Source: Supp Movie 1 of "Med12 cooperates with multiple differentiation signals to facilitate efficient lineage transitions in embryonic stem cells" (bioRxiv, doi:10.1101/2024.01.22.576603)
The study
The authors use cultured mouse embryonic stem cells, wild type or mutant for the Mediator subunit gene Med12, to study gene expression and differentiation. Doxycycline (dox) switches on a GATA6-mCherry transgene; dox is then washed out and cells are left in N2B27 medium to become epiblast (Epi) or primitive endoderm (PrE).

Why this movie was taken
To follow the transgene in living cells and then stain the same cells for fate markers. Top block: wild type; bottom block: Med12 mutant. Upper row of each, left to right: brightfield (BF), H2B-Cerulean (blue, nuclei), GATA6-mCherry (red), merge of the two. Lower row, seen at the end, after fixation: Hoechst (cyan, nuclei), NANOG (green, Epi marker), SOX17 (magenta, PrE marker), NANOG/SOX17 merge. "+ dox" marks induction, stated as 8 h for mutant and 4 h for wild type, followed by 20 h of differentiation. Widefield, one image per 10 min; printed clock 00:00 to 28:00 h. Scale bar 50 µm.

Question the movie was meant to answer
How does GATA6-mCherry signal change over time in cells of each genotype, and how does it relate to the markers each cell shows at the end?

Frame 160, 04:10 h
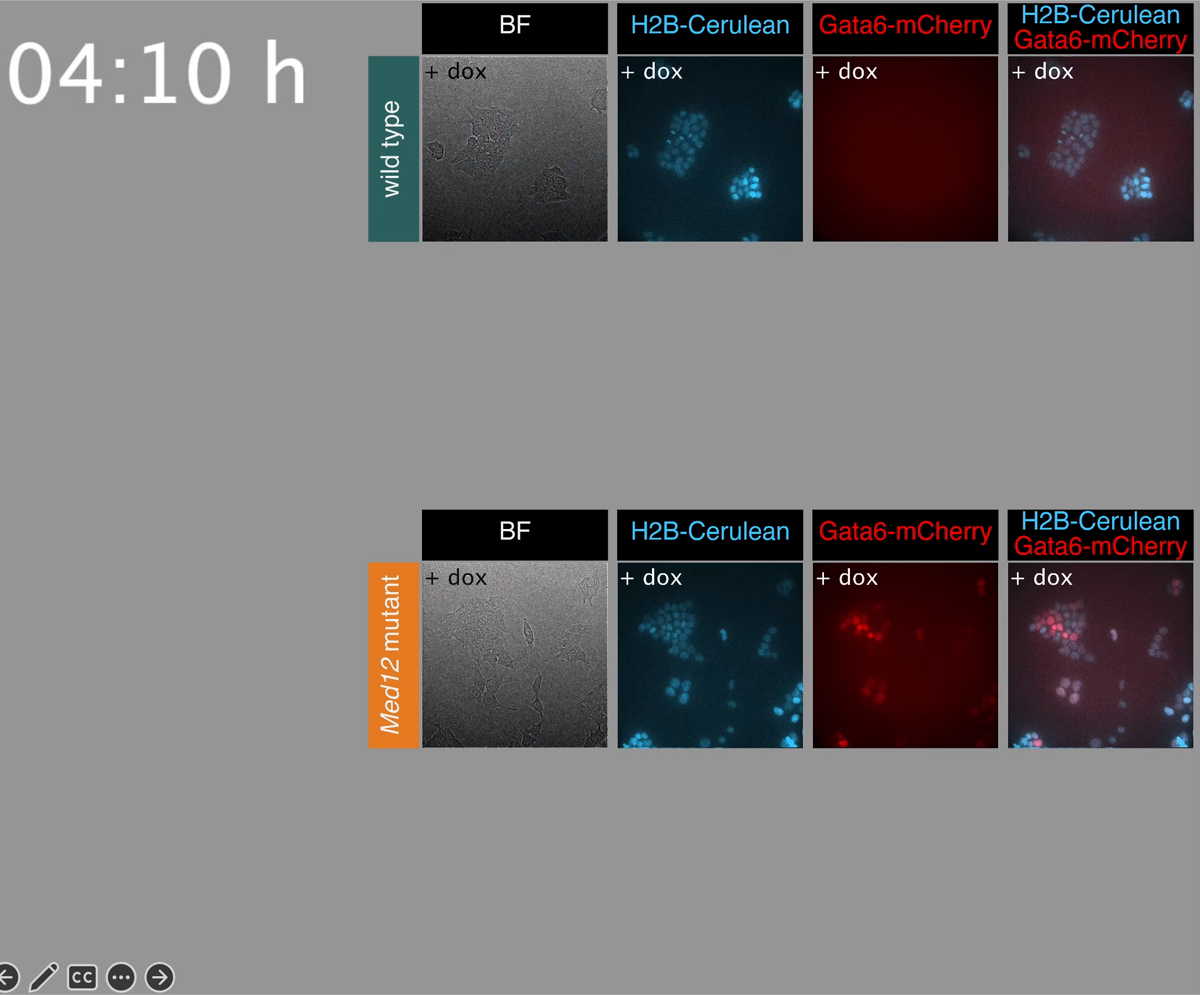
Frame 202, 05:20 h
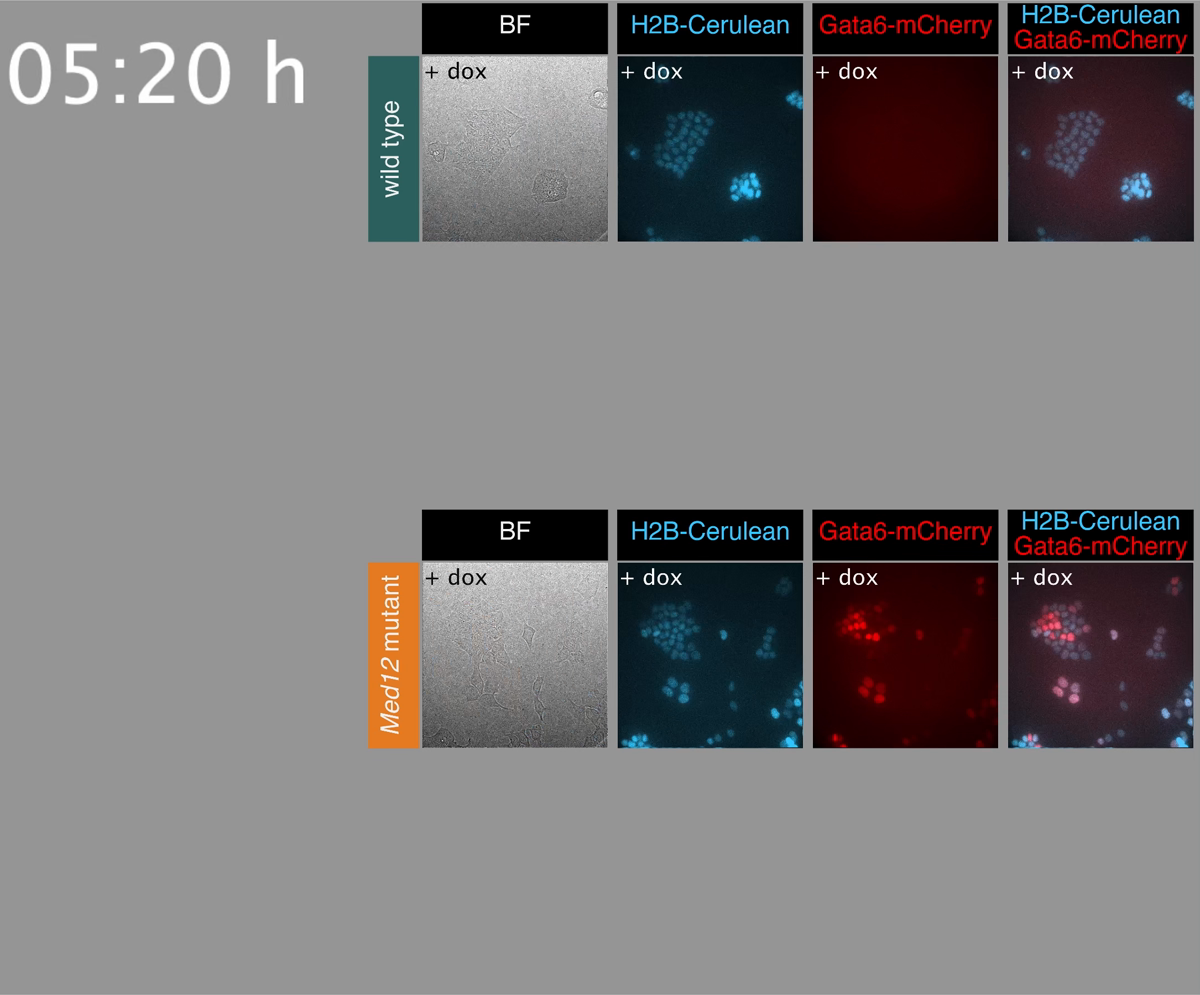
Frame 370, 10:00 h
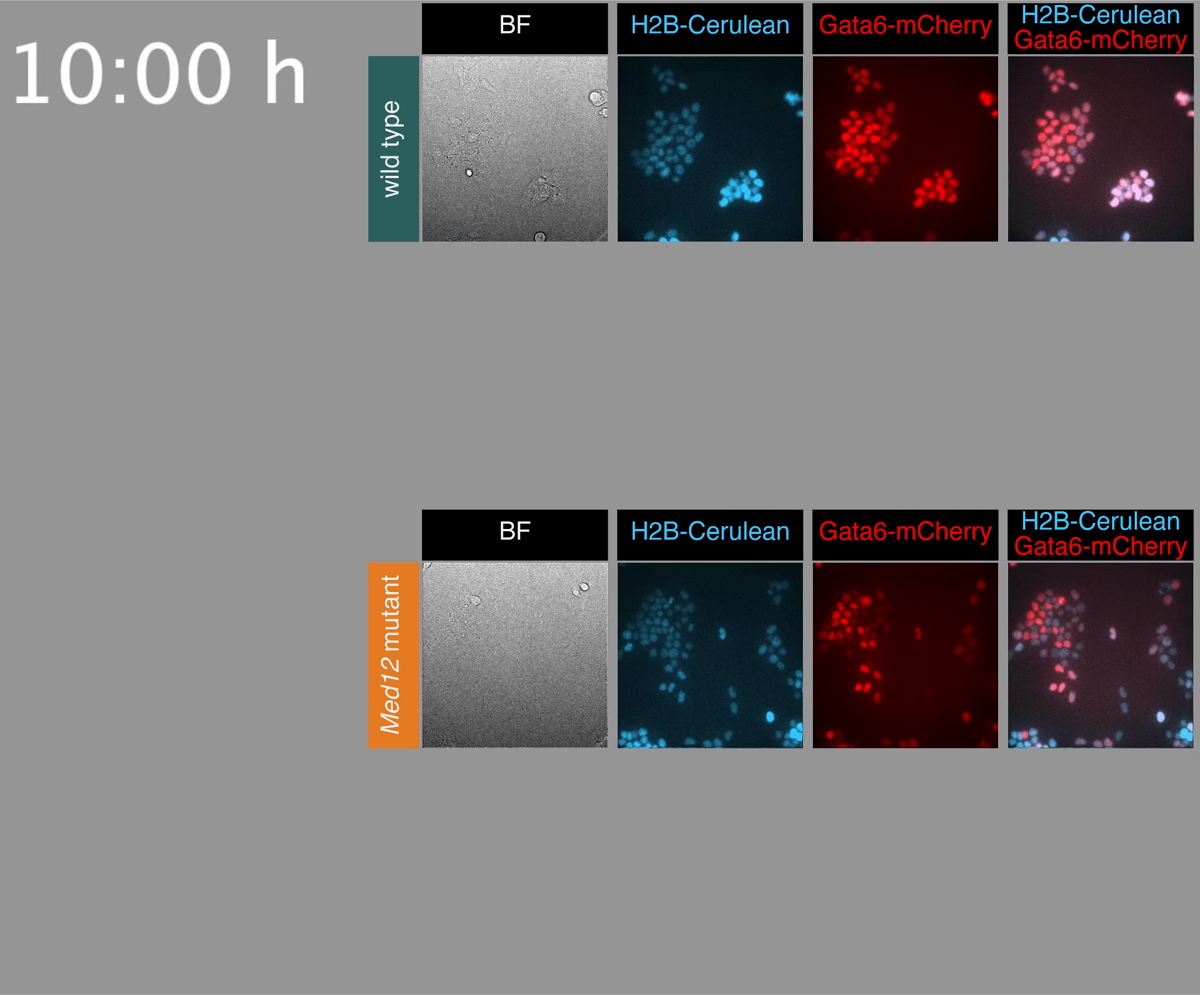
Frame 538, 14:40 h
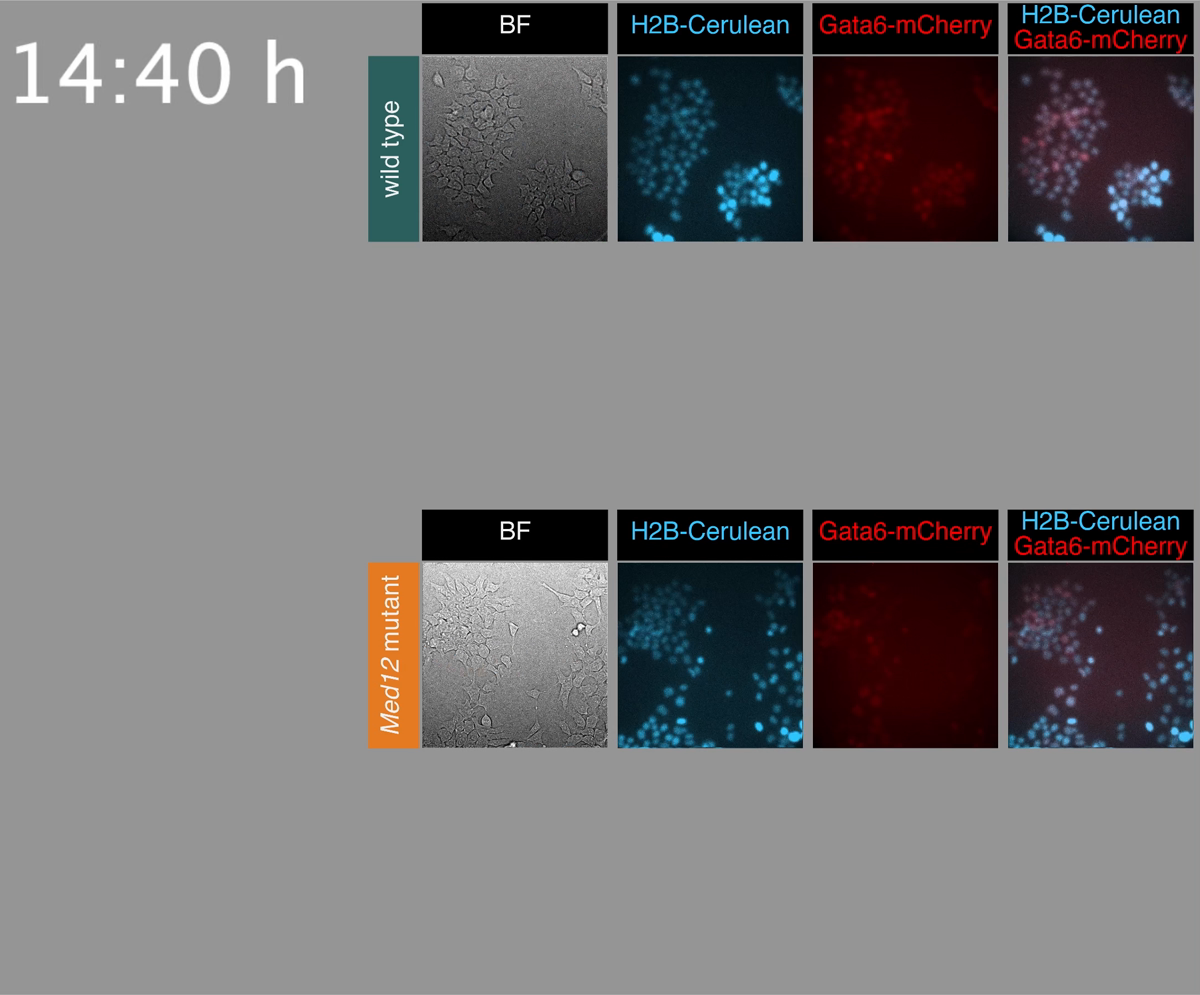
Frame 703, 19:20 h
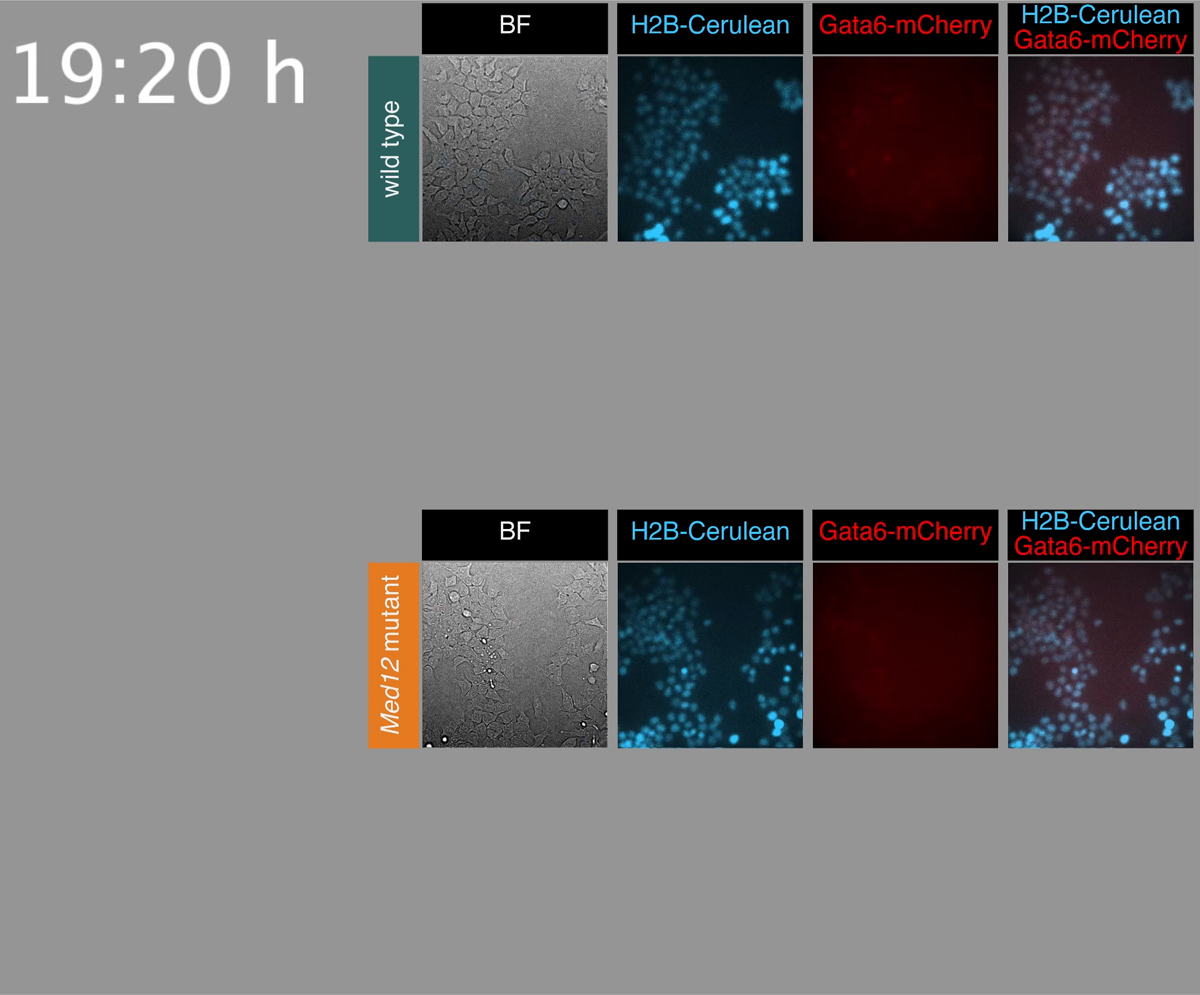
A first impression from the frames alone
The early, bright GATA6-mCherry region ends mostly NANOG-positive, while the strongest SOX17 lies elsewhere. Seen: mutant mCherry is earliest and brightest in part of the upper colony and the small group below it, and residual signal lasts longest there (14:40). In the final stain the upper colony and central chain are mostly NANOG-positive, with SOX17 only at the outer margin; strong SOX17 sits along the lower edge. Inference: if cells stayed roughly in place, GATA6 dose is a poor predictor of fate in the mutant, as expected if MED12 loss weakens the step from GATA6 to the endogenous endoderm programme. FGF4 from dense NANOG cells would normally favour endoderm in neighbours, which makes a NANOG-rich, pulse-rich colony more surprising. Cell movement between regions, division, or a dose below threshold could also produce the mismatch.

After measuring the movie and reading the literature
GATA6-bright mutant patch ends mostly NANOG-positive
In one Med12-mutant field the colony that lit up early with GATA6 ends mostly NANOG-positive (56 NANOG+, 11 SOX17+ of 84 nuclei) and the strongest SOX17 lies near the bottom, but 13 of 20 bottom SOX17+ nuclei could not be followed back to the pulse, and the authors' own single-cell tracking finds that GATA6 level predicts fate about equally, and only modestly, with and without MED12.

The test that would decide this, dependable tracking at matched dose over many fields, cannot be run on one small display movie. The verdict therefore rests on the authors' tracking, with my measurements as context.

Cells pulsed with GATA6 become endoderm-like (SOX17) or epiblast-like (NANOG). The first reader saw the early, bright region of a Med12-mutant field end NANOG-rich, with strong SOX17 elsewhere, and suspected that MED12 loss uncouples dose from fate.

Seen: the upper-left region ends with 56 NANOG+ and 11 SOX17+ of 84 nuclei, the lower band with 18 and 20 of 62. Eight of the 12 strongest SOX17 nuclei are low. The stain matches the last live frame well.

The dose contrast is less clean. The colony mixes bright and dim cells; only the small satellite below it is uniformly bright. Panel edges are dimmer in both genotypes. At 10 h the lower-edge median is above the colony's after correction (64 v 48) but below it before (33 v 43), and the brightest cells are in the colony either way.

Cells also moved. The satellite travelled down and divided. Of 20 lower SOX17+ nuclei, 13 could not be followed before 10 h; so could not 11 of 18 lower NANOG+ nuclei. These are entries and tracking failures together.

Some measurements favour the first reader. Satellite descendants were 0-1 SOX17+ of 4-14 in six tracker settings. Among nuclei with the highest mCherry at 10 h, the mutant had 4 SOX17+ and 15 NANOG+, wild type 25 and 34; 8 and 9 h lean the same way. But these mutant nuclei come from only 10 ancestors, the next dose bin does not show it at 10 h, and the tracker is poor: AUC 0.61-0.66 in the mutant and 0.50-0.64 in wild type, where the authors find about 0.7.

The paper asked this question directly. Fig. 4 Supp 1G-J shows overlapping doses for the two fates, similar AUC in both genotypes and a slightly lower mutant threshold. Cells sorted for equal mCherry and given FGF4 mostly become endoderm in both. The authors conclude that MED12 loss impairs transgene induction, not differentiation potential. Earlier papers report a dose threshold and proportions buffered against dose by FGF4, so bright cells that stay NANOG+ are not surprising; that step is inference.

Verdict: a real pattern in one field. Decoupling by MED12 loss is not supported. A small high-dose deficit is untested, and its cause unknown.

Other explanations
A. MED12 loss weakens the step from GATA6 to the endogenous endoderm programme. For: items 1-3 above; the high-dose comparison leans this way. Against: only 10 mutant ancestors, largely one satellite; in the 80-120 bin at 10 h the mutant is not lower (5/7 v 5/12); the pulse lengths differ (8 v 4 h); the authors' AUC, threshold and sorting data speak against it. About 10%.
B. Mapping artefact, with high-dose cells becoming SOX17+ and moving away. For: movement, entry, dim edges. Against: stain registers well; satellite descendants mostly not SOX17+; the authors plot high-mCherry mutant Epi traces. About 5%.
C. Position or local signalling sets fate more than dose in this field. For: SOX17+ nuclei at the colony margin, 9/34 v 2/50. Against: the left margin was also brightest, so dose and position are confounded; there is no signalling readout. About 10% as main cause.

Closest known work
Nearest: PMC12079664 (published version of the source; passage opened), same movie and tracking test, same conclusion. PMC4689219 (Schröter 2015; passages opened): same assay with GATA4-mCherry, no Med12; dose threshold predicts fate with AUC 0.8-0.9, stronger than here. PMC8602943 (passages opened): in N2B27 alone, population proportions are largely insensitive to GATA4 dose through short-range FGF4; no Med12. Left as new: only the spatial description of this one field and the few satellite descendants.

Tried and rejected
Early nucleus detectors put points on background or borders, giving a false registration score. The drift test of a check and registration of a check included panel borders; both replaced by interior-only tests with a control. A check printed no counts and was not used. Uncorrected AUC (mutant 0.56-0.62, wild type 0.54-0.62); flat-fielded, mutant 0.62-0.69 and wild type 0.51-0.61 at 8-12 h; six tracker settings at 10 h, mutant 0.61-0.66 (intervals 0.42-0.84), wild type 0.50-0.64 (0.32-0.77). Settings agree within 4 px for only 41-71% of mutant and 38-59% of wild-type nuclei. As a positive control this fails: the authors find about 0.7 in wild type. One very strong SOX17 nucleus (id 18) traced near a bright red lower-left cell at 10-11 h, but the next frames are ambiguous, so it is not used. Display is 8-bit and may clip (maximum 255), so doses are relative.

